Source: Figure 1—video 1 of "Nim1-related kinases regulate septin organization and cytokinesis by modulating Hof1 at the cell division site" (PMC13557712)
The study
The authors use live imaging, gene deletions and artificial tethering in Saccharomyces cerevisiae to ask how four kinases that associate with septins (Elm1, Gin4, Hsl1, Kcc4) act on septin organization and cytokinesis.

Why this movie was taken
It is part of the basic description of the kinases through the cell cycle. Four panels side by side, left to right: Elm1, Gin4, Hsl1, Kcc4. Each shows cells in which the named kinase is tagged with GFP at its own gene (green). Magenta is mRuby2-Tub1 (tubulin), used to follow the spindle and so cell-cycle stage. No deletion or treatment is indicated. No brightfield or membrane marker is shown, so cell outlines are not marked. The printed clock runs from 0 to 60 min, with about 61 distinct frames, so about 1 min apart. The images are probably deconvolved maximum-intensity projections of a z-stack; the microscope used for this movie is not stated outright. Scale bar 5 µm.

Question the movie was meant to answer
Where is each kinase, how does its signal change over time relative to the tubulin signal, and do the four differ?

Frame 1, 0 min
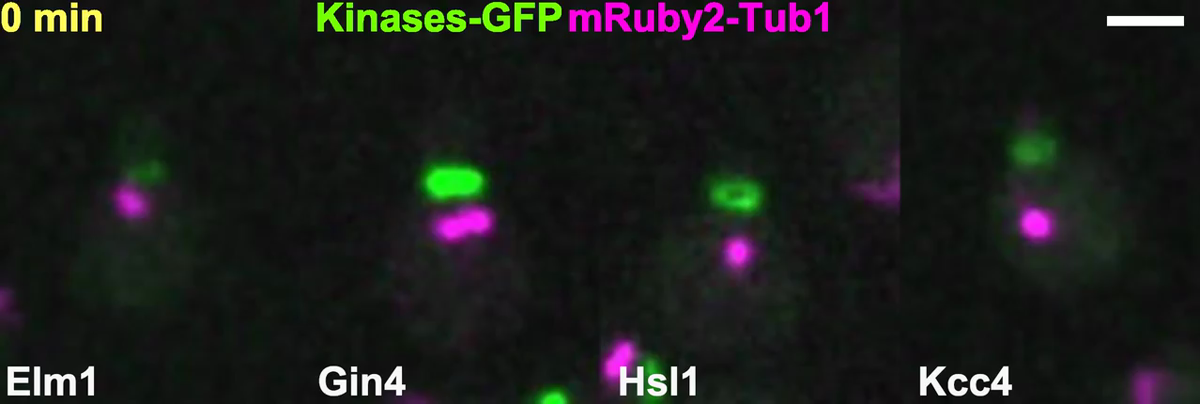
In budding yeast, septin filaments form a collar at the neck between mother and bud, which acts as a scaffold for cytokinesis proteins and a diffusion barrier. Elm1, Gin4, Hsl1 and Kcc4 associate with this collar. Other work shows that they help to organize septins, that Elm1 acts upstream of Gin4 and Hsl1, and that Hsl1 links the collar to mitotic entry through Swe1 degradation. At cytokinesis the septin hourglass remodels into a double ring, with the actomyosin ring constricting between. The movie asks when each kinase joins and leaves the neck, using mRuby2-Tub1 as the cell-cycle clock.

All four kinases are already concentrated at what must be the bud neck, with faint cytoplasmic haze marking the probable mother on the spindle side. Gin4 forms a dense band, Hsl1 a ring with a dim centre, probably the collar seen obliquely, Kcc4 a weaker patch, and Elm1 only a faint one. The Gin4 cell has a short two-lobed spindle lying roughly parallel to the neck, so it is before anaphase. The others show compact tubulin spots, suggesting unseparated spindle poles or very short spindles. Elm1 may therefore still be accumulating, though panel brightness may not be comparable.

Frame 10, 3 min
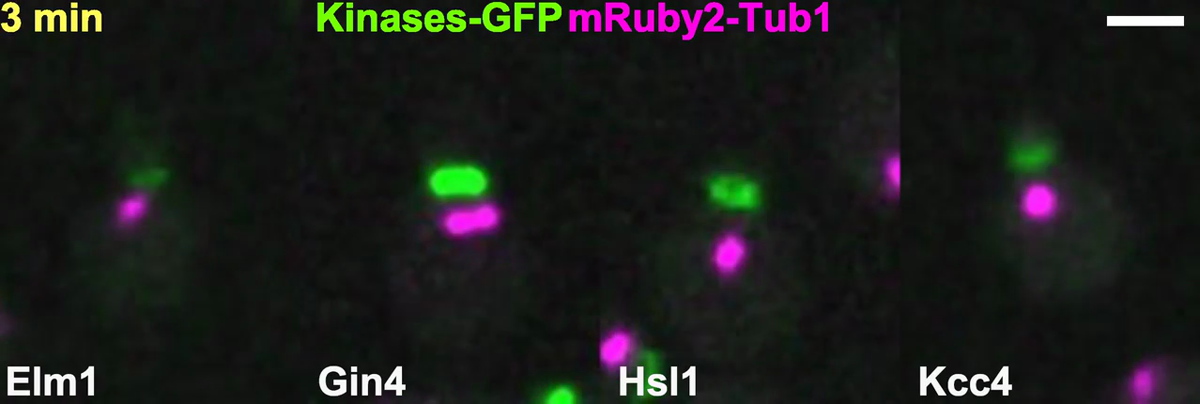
The four kinases stay at the neck with no lasting change in level or shape, while the microtubules keep moving beneath them, so the kinases look stably held on the septin collar on this timescale. In the Gin4 cell the spindle tilts at 1 min and then swings back roughly parallel to the neck without lengthening, which fits a preanaphase spindle still being oriented.

In the Kcc4 cell the compact tubulin body moves toward the neck, mostly in the first minute, and stays closer. At 1 min a faint tubulin signal also overlaps the Kcc4 patch, possibly a cytoplasmic microtubule reaching into the neck or bud. In other work, such microtubules are guided along actin cables by Kar9 and Myo2 or pulled by cortical dynein, which could explain both movements, though neither force is visible here. Elm1's tubulin body changes angle and Hsl1's shifts slightly, but neither elongates. Elm1 has not accumulated detectably.

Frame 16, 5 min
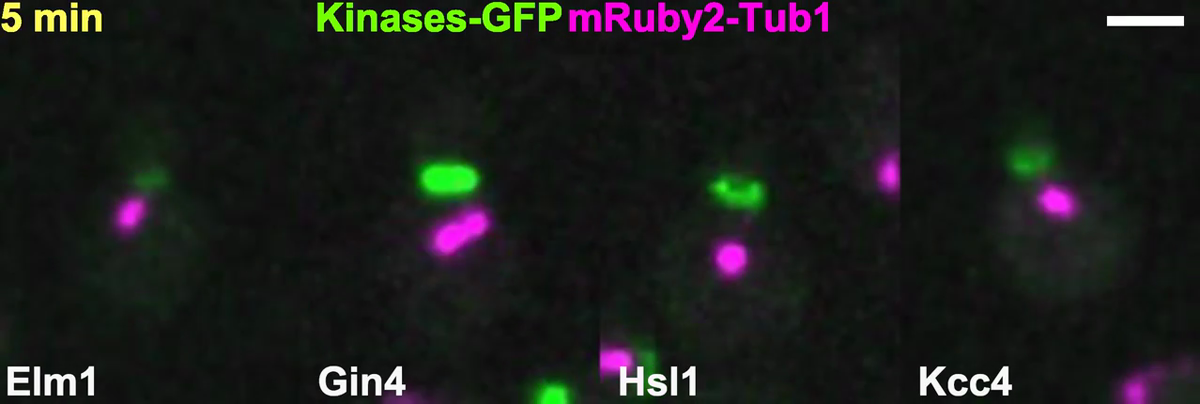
The spindles keep turning beneath stable kinase collars, so these cells still appear to be before anaphase. The Gin4 spindle tilts again by 4 min and stays tilted at 5 min: its neck-side pole remains near the collar while the other swings deeper into the mother. This pivot brings the spindle closer to the mother-bud axis without clear elongation. Cytoplasmic microtubules anchored or pulled at the neck-side pole could produce it, but none is resolved here, and the earlier swing back means the alignment may not last.

In the Kcc4 cell, the round tubulin body becomes a short bar by 4 min, then changes angle. It may be a short spindle that was previously end-on, or one beginning to lengthen; projection cannot separate these. Hsl1's body instead becomes rounder, consistent with rotation in depth.

Hsl1 and Kcc4 appear more arc-like at 5 min, probably collars viewed obliquely rather than septin remodeling. Elm1 remains faint, without sustained accumulation.

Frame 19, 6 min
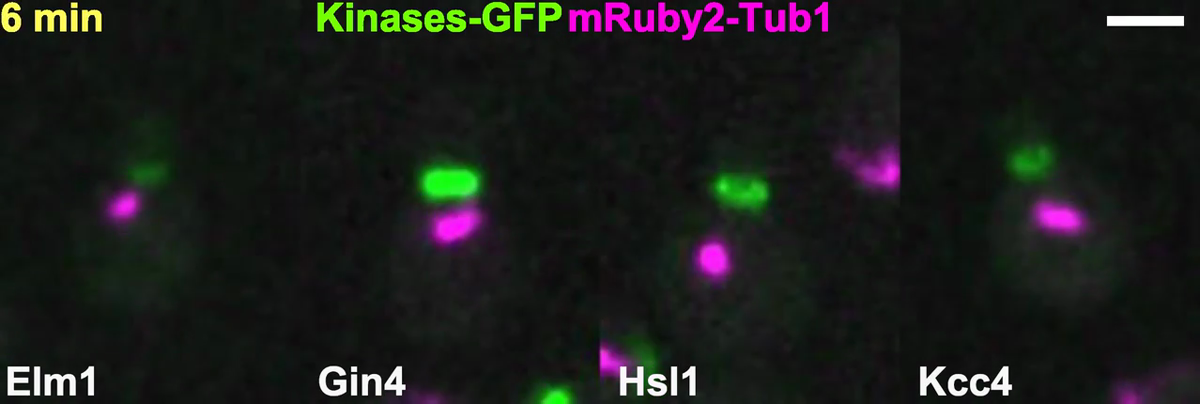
The kinases remain on the neck collar while the nuclei and spindles are repositioned beneath them, as expected before anaphase. The Gin4 spindle moves closer to the neck by roughly a sixth of the neck's width, but its tilt eases slightly and it looks shorter. Real shortening is possible, but one pole dipping in depth is the simpler explanation, so its alignment is still unsettled. Distances are best given relative to the neck, because the printed scale would make it nearly 4 µm wide, versus about 1 µm normally.

The Kcc4 tubulin bar backs away from the neck by about a third of the neck's width, so its earlier approach was not lasting. It also looks longer, strengthening the case for a short bipolar spindle, though rotation into the image plane could account for the length.

The Hsl1 spindle body slides sideways in the mother, and a faint tubulin signal between it and the collar at 5 min is no longer visible. That may have been a cytoplasmic microtubule shrinking or leaving the neck; such transient contacts could produce these back-and-forth movements. Elm1 stays faint at the neck.

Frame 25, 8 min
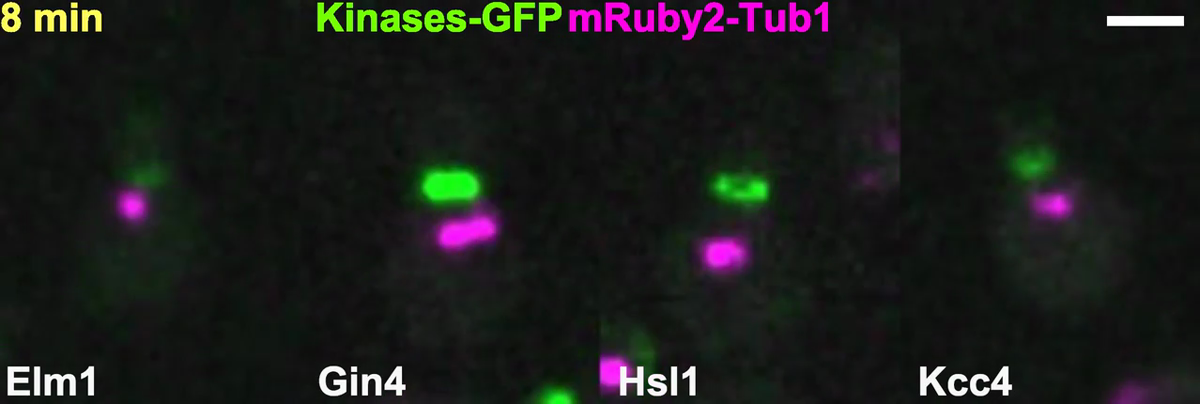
The four kinases remain on the neck collar while the spindles keep shifting, with no sign of anaphase or septin remodeling. The Gin4 spindle looks about a fifth longer at 8 min, undoing its apparent shortening and favouring the earlier idea that one pole had dipped in depth. Modest real growth is possible, but it still lies closer to parallel with the neck than to the mother-bud axis.

The Hsl1 tubulin body changes from round to oval and then unequal two-lobed, as expected if a short bipolar spindle turns into view. Elm1's bar instead becomes a round spot beside the collar, probably rotating end-on. Kcc4's spindle returns toward the neck by about a third of the neck's width, mostly by 7 min, and shortens, so its longer bar was not lasting elongation.

Beside the Hsl1 cell, a neighbour's tubulin structure fades within about a minute, possibly microtubule disassembly, though it may have left the crop or imaged depth.

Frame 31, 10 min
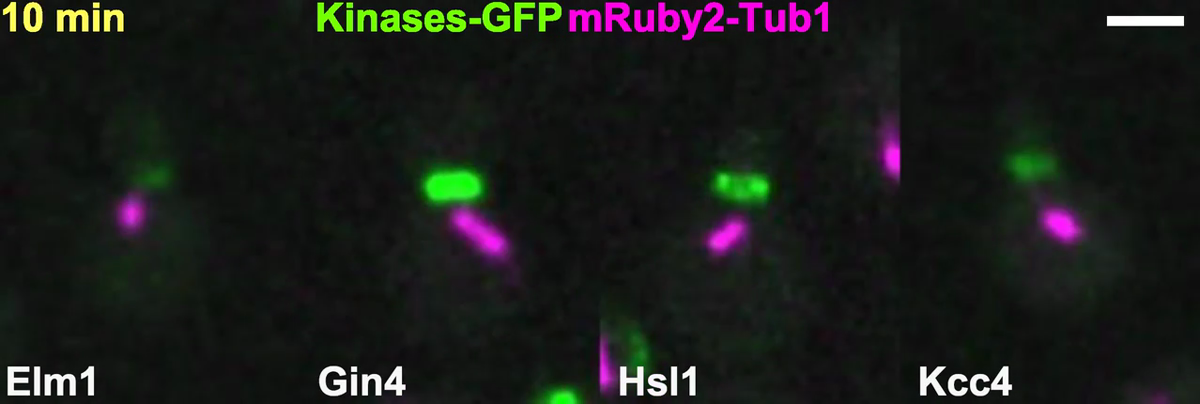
The mitotic spindles are being swung toward the mother-bud axis while the kinases stay on the collar, still with no clear anaphase. The Gin4 spindle rotates most, between 8 and 9 min: one pole sits just below the collar and the other points deep into the mother, an oblique alignment kept at 10 min. A faint tubulin wisp beyond the deep pole is probably a cytoplasmic microtubule. The spindle looks slightly longer by 10 min, but a change in depth could explain that.

The Hsl1 spindle stays compact until 9 min, then by 10 min moves toward the neck by over a quarter of the neck's width and becomes a narrow tilted bar, strengthening the case for a short bipolar spindle. Such a rapid approach suggests pulling by cytoplasmic microtubules, through Kar9-Myo2 or dynein. Kcc4's spindle lengthens at 9 min but shortens and retreats by 10 min, again arguing against anaphase.

Hsl1's neighbour regains bright tubulin by 9 min, so movement out of view now looks likelier than the disassembly suggested earlier.

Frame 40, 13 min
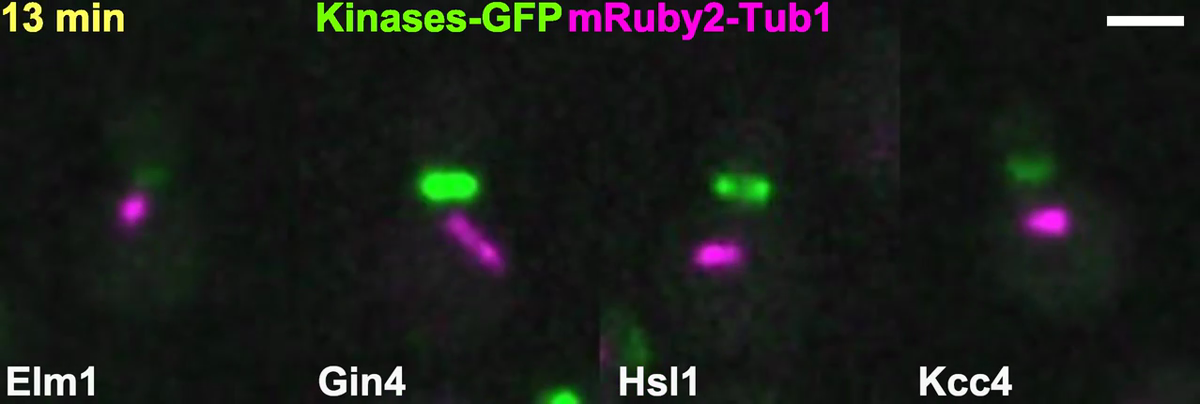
The spindles are still being moved about beneath the collars, and their swings remain reversible, but Kcc4 has begun to leave the neck. Its collar signal is steady until about 11 min and then falls by roughly a quarter by 13 min, while Elm1, Gin4 and Hsl1 hold. The drop exceeds the slight dimming of cytoplasmic haze in the same mother, so bleaching alone is an unlikely explanation; the fall may still prove temporary.

The Hsl1 spindle loses its approach to the neck: by 11 min it is broad and roughly parallel to the collar, by 12 min it tilts the opposite way, and by 13 min it has drifted deeper into the mother by about a third of the neck's width. The pull suggested earlier was therefore transient, as if a cytoplasmic microtubule had let go or shrunk. Kcc4's spindle rounds up at 11 min, then reappears as a bar nearly parallel to the neck, best explained by rotation through depth.

Gin4's spindle keeps its oblique alignment, making this the most stable orientation so far. By 13 min it looks thinner and dimmer, which could be early stretching, but its length is close to that at 11 min, so anaphase is not established.

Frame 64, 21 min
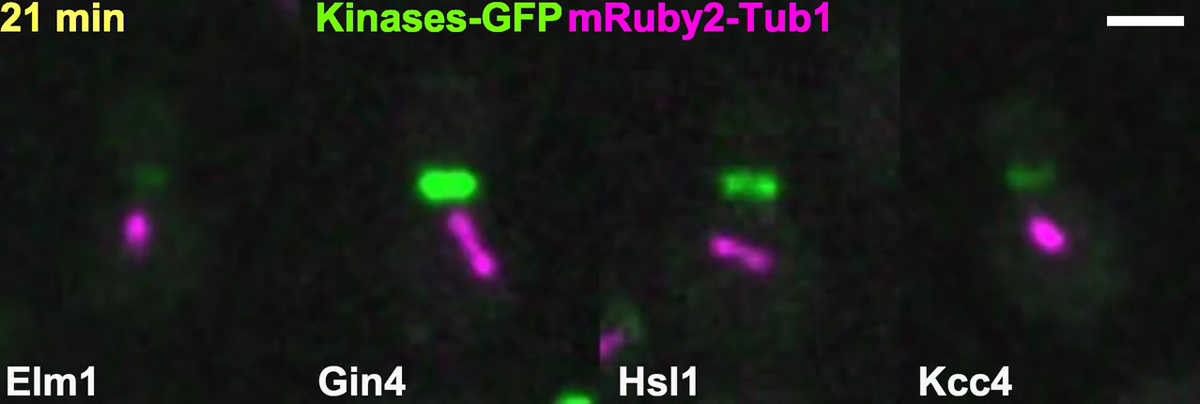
Kcc4 keeps draining from the neck while its cell is still before anaphase: by about 20 min its collar signal is near half its early level. Elm1, Gin4 and Hsl1 show no matching decline, though Gin4 is too saturated to reveal a modest one. Haze in the Kcc4 mother dims by only about a fifth, so most of the loss is probably real. The four kinases therefore seem not to be tied to the collar by one common switch.

The spindles stay in a prolonged preanaphase state, still being positioned. Gin4's swings closer to the mother-bud axis, most clearly at 18 min, with its neck-side pole just under or touching the collar. At 21 min it is two-lobed and only about a tenth longer than at 13 min, which weakens the idea of early stretching and fits a metaphase spindle held near the neck.

Hsl1's spindle becomes a narrow bar by 14 min and stays longer, so it has probably extended to metaphase length, though rotation may contribute. It keeps rocking: its tilt reverses between 19 and 21 min, so neither pole is yet held at the neck. Kcc4's spindle rotates from parallel to oblique, and Elm1's stays compact. Hsl1's two bright ends fit a hollow collar seen side-on; a double ring would split along the mother-bud axis.

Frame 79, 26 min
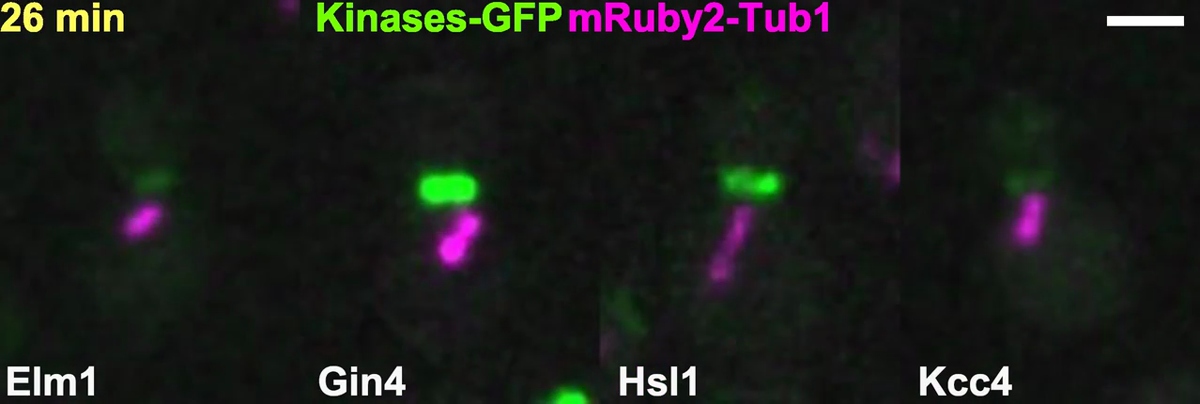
The spindles are still being turned at the neck, but Hsl1's and Kcc4's have become better aligned while Gin4's has lost its hold. The Hsl1 spindle reverses its tilt by 22 min, then swings one pole up toward the collar. Between 25 and 26 min it becomes half as long again, thinner and dimmer, as expected if it is starting to stretch, but rotation into the image plane could contribute and neither pole has clearly entered the bud. Kcc4's spindle turns toward the mother-bud axis and reaches the collar at 25 min, probably drawn in by cytoplasmic microtubules, with a faint tip overlapping the kinase.

Gin4's spindle stays oblique until 23 min, then pivots nearly parallel to the neck by 25 min and tilts the opposite way at 26 min. Its earlier alignment was therefore only temporary; its shorter, brighter form probably reflects a tilt in depth.

Kcc4 continues to leave: by 25-26 min about a third of its early neck signal remains, seen as two weak spots at the sides of the neck, with its spindle still short. The spots stay distinct rather than blurred, so loss of focus does not explain the fading. Gin4 and Hsl1 show no lasting change; Elm1 looks somewhat fainter, but its weak signal fluctuates.

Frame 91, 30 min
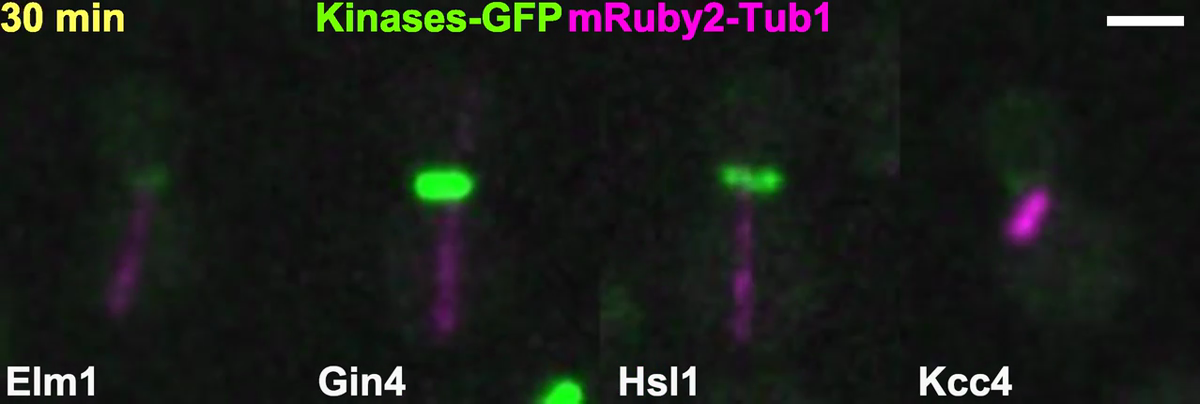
Three of the four cells have entered anaphase, and in those three the kinases remain at the neck. Hsl1's spindle keeps lengthening and swings onto the mother-bud axis, confirming that its earlier thinning was the start of stretching. Elm1's extends mainly after 28 min. Gin4's stays short and bright until 28 min, then its visible length nearly triples within about a minute, partly by coming level but too dramatic and sustained for the earlier rocking. In other work, separase cuts cohesin at this point and kinesin-5 motors slide interpolar microtubules apart; loss of kinetochore microtubules probably helps make these spindles thin and dim.

Each long spindle reaches its collar. In the Gin4 cell, faint tubulin lies in the bud by 30 min, either the leading spindle half or a cytoplasmic microtubule. Kcc4's spindle remains short and rocking, with a faint tubulin process reaching past the neck at 29 min. Only about a fifth of its kinase's early signal is left, so most Kcc4 has left the neck before anaphase in this cell.

Hsl1 is an APC/C target in other work, yet its neck signal is undiminished, so anaphase onset does not immediately clear it.

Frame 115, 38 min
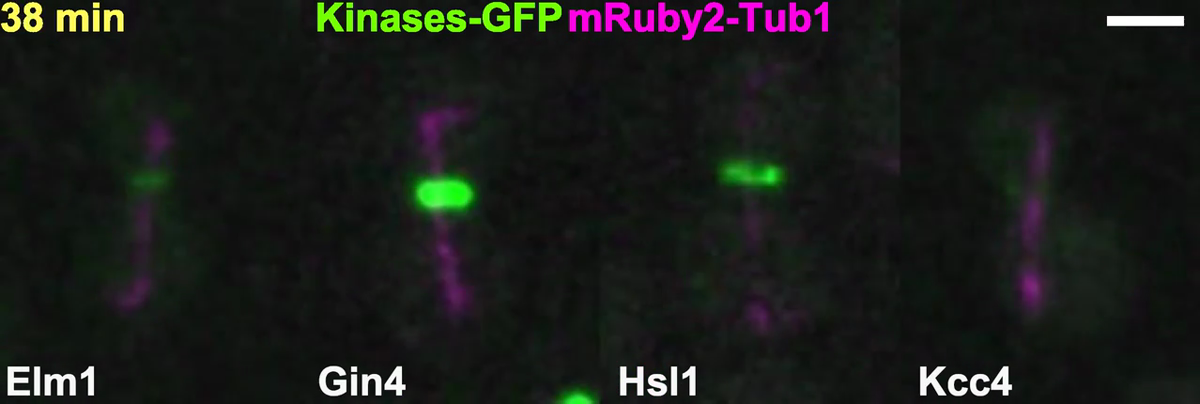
All four cells are now in anaphase, with their spindles carried through the neck. Kcc4's begins stretching at 31 min, roughly doubles by 32 min and passes into the bud, then extends more slowly, matching the fast-then-slow elongation known in yeast. The other spindles also come to span mother and bud, with Hsl1's becoming very long and dim in the middle, probably because few interpolar microtubules remain there.

Gin4's spindle surges into the bud at 32 min, leaving only a short mother-side segment, then moves back by 34 min. Such swings suggest cortical dynein pulling alternately from the two cells. The preceding thin bud signal was therefore probably a cytoplasmic microtubule. The bent bud-side tubulin at 36–38 min may be another, or a spindle end curving along the cortex.

Kcc4's last trace, about a seventh of its early level when its spindle starts to stretch, fades into background by about 37 min, completing a loss that ran mostly through the preanaphase period. Elm1, Gin4 and Hsl1 remain at the neck without clear ring splitting. Hsl1 holds its level until about 33 min and then slips by roughly a fifth by 38 min, some minutes after its own anaphase began; Elm1 stays weak but present.

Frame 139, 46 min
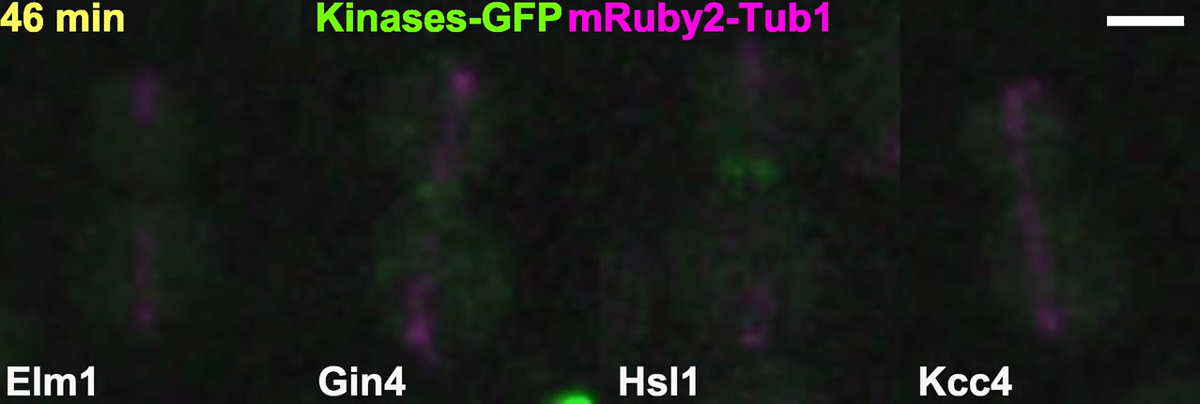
The cells are near the end of anaphase, and the three remaining kinases leave the neck within a few minutes of one another. Gin4's dense band shrinks slightly by 44 min, then collapses to a trace within about two minutes. A diffuse haze rises in both mother and bud, so much of Gin4 is probably released rather than destroyed. A neighbour's Gin4 stays bright, arguing against bleaching, though the band's saturation may hide an earlier decline. In other work, Elm1 and Gin4 leave just before or during the septin hourglass-to-double-ring transition, Elm1 slightly earlier [PMC12591035]; mitotic-exit dephosphorylation is a possible trigger, but no septin marker confirms either here.

Elm1 fits that order, fading mostly between 40 and 44 min and gone by 45. Hsl1's slow decline speeds up: it is near half its plateau at 43 min and a patchy remnant of about a fifth by 45 min, without a clear matching rise in haze. That is consistent with APC/C-driven degradation, although dispersal below detection or some bleaching could contribute.

By 46 min, Gin4's spindle has a gap on the mother side of the neck and Elm1's has one across it, suggesting midzone breakdown or a midzone too thin to detect. Kcc4's spindle remains continuous, so its kinase left the neck long before spindle breakdown.

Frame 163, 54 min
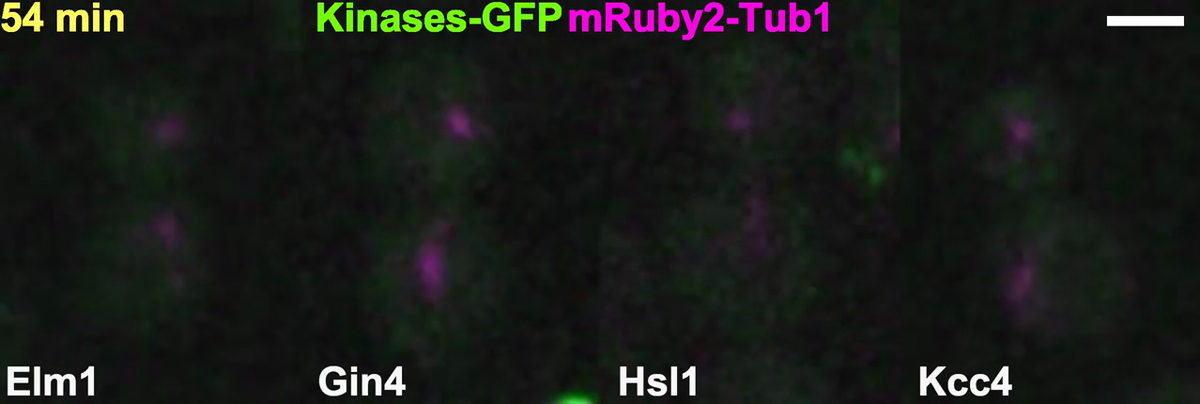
All four cells have taken their spindles apart, the mark of mitotic exit, and no kinase has returned to the old neck. Breakdown is abrupt in the Gin4 and Kcc4 cells: faint tubulin still crosses the neck at 47–48 min, but by 50 min only two separate short bodies remain. Gin4's gap at 46 min was therefore probably a midzone too thin to detect, not breakdown. In other work, falling Cdk activity and Aurora B/Ipl1, APC-Cdh1 and kinesin-8 dismantle the midzone.

The freed poles then draw back from the far cell ends, fastest between 48 and 50 min in the Gin4 mother, as nuclei presumably relax once nothing pushes them apart. Gin4's mother-side bar swings nearly parallel to the neck and then back toward the axis; it is probably a bundle of cytoplasmic microtubules on one pole.

Hsl1's remnant is nearly gone by 47–48 min, and Gin4's trace disappears similarly. A neighbour's Hsl1 patch strengthens by 54 min, arguing against bleaching, though it may have moved into view. Without a membrane marker, cell separation cannot be judged.

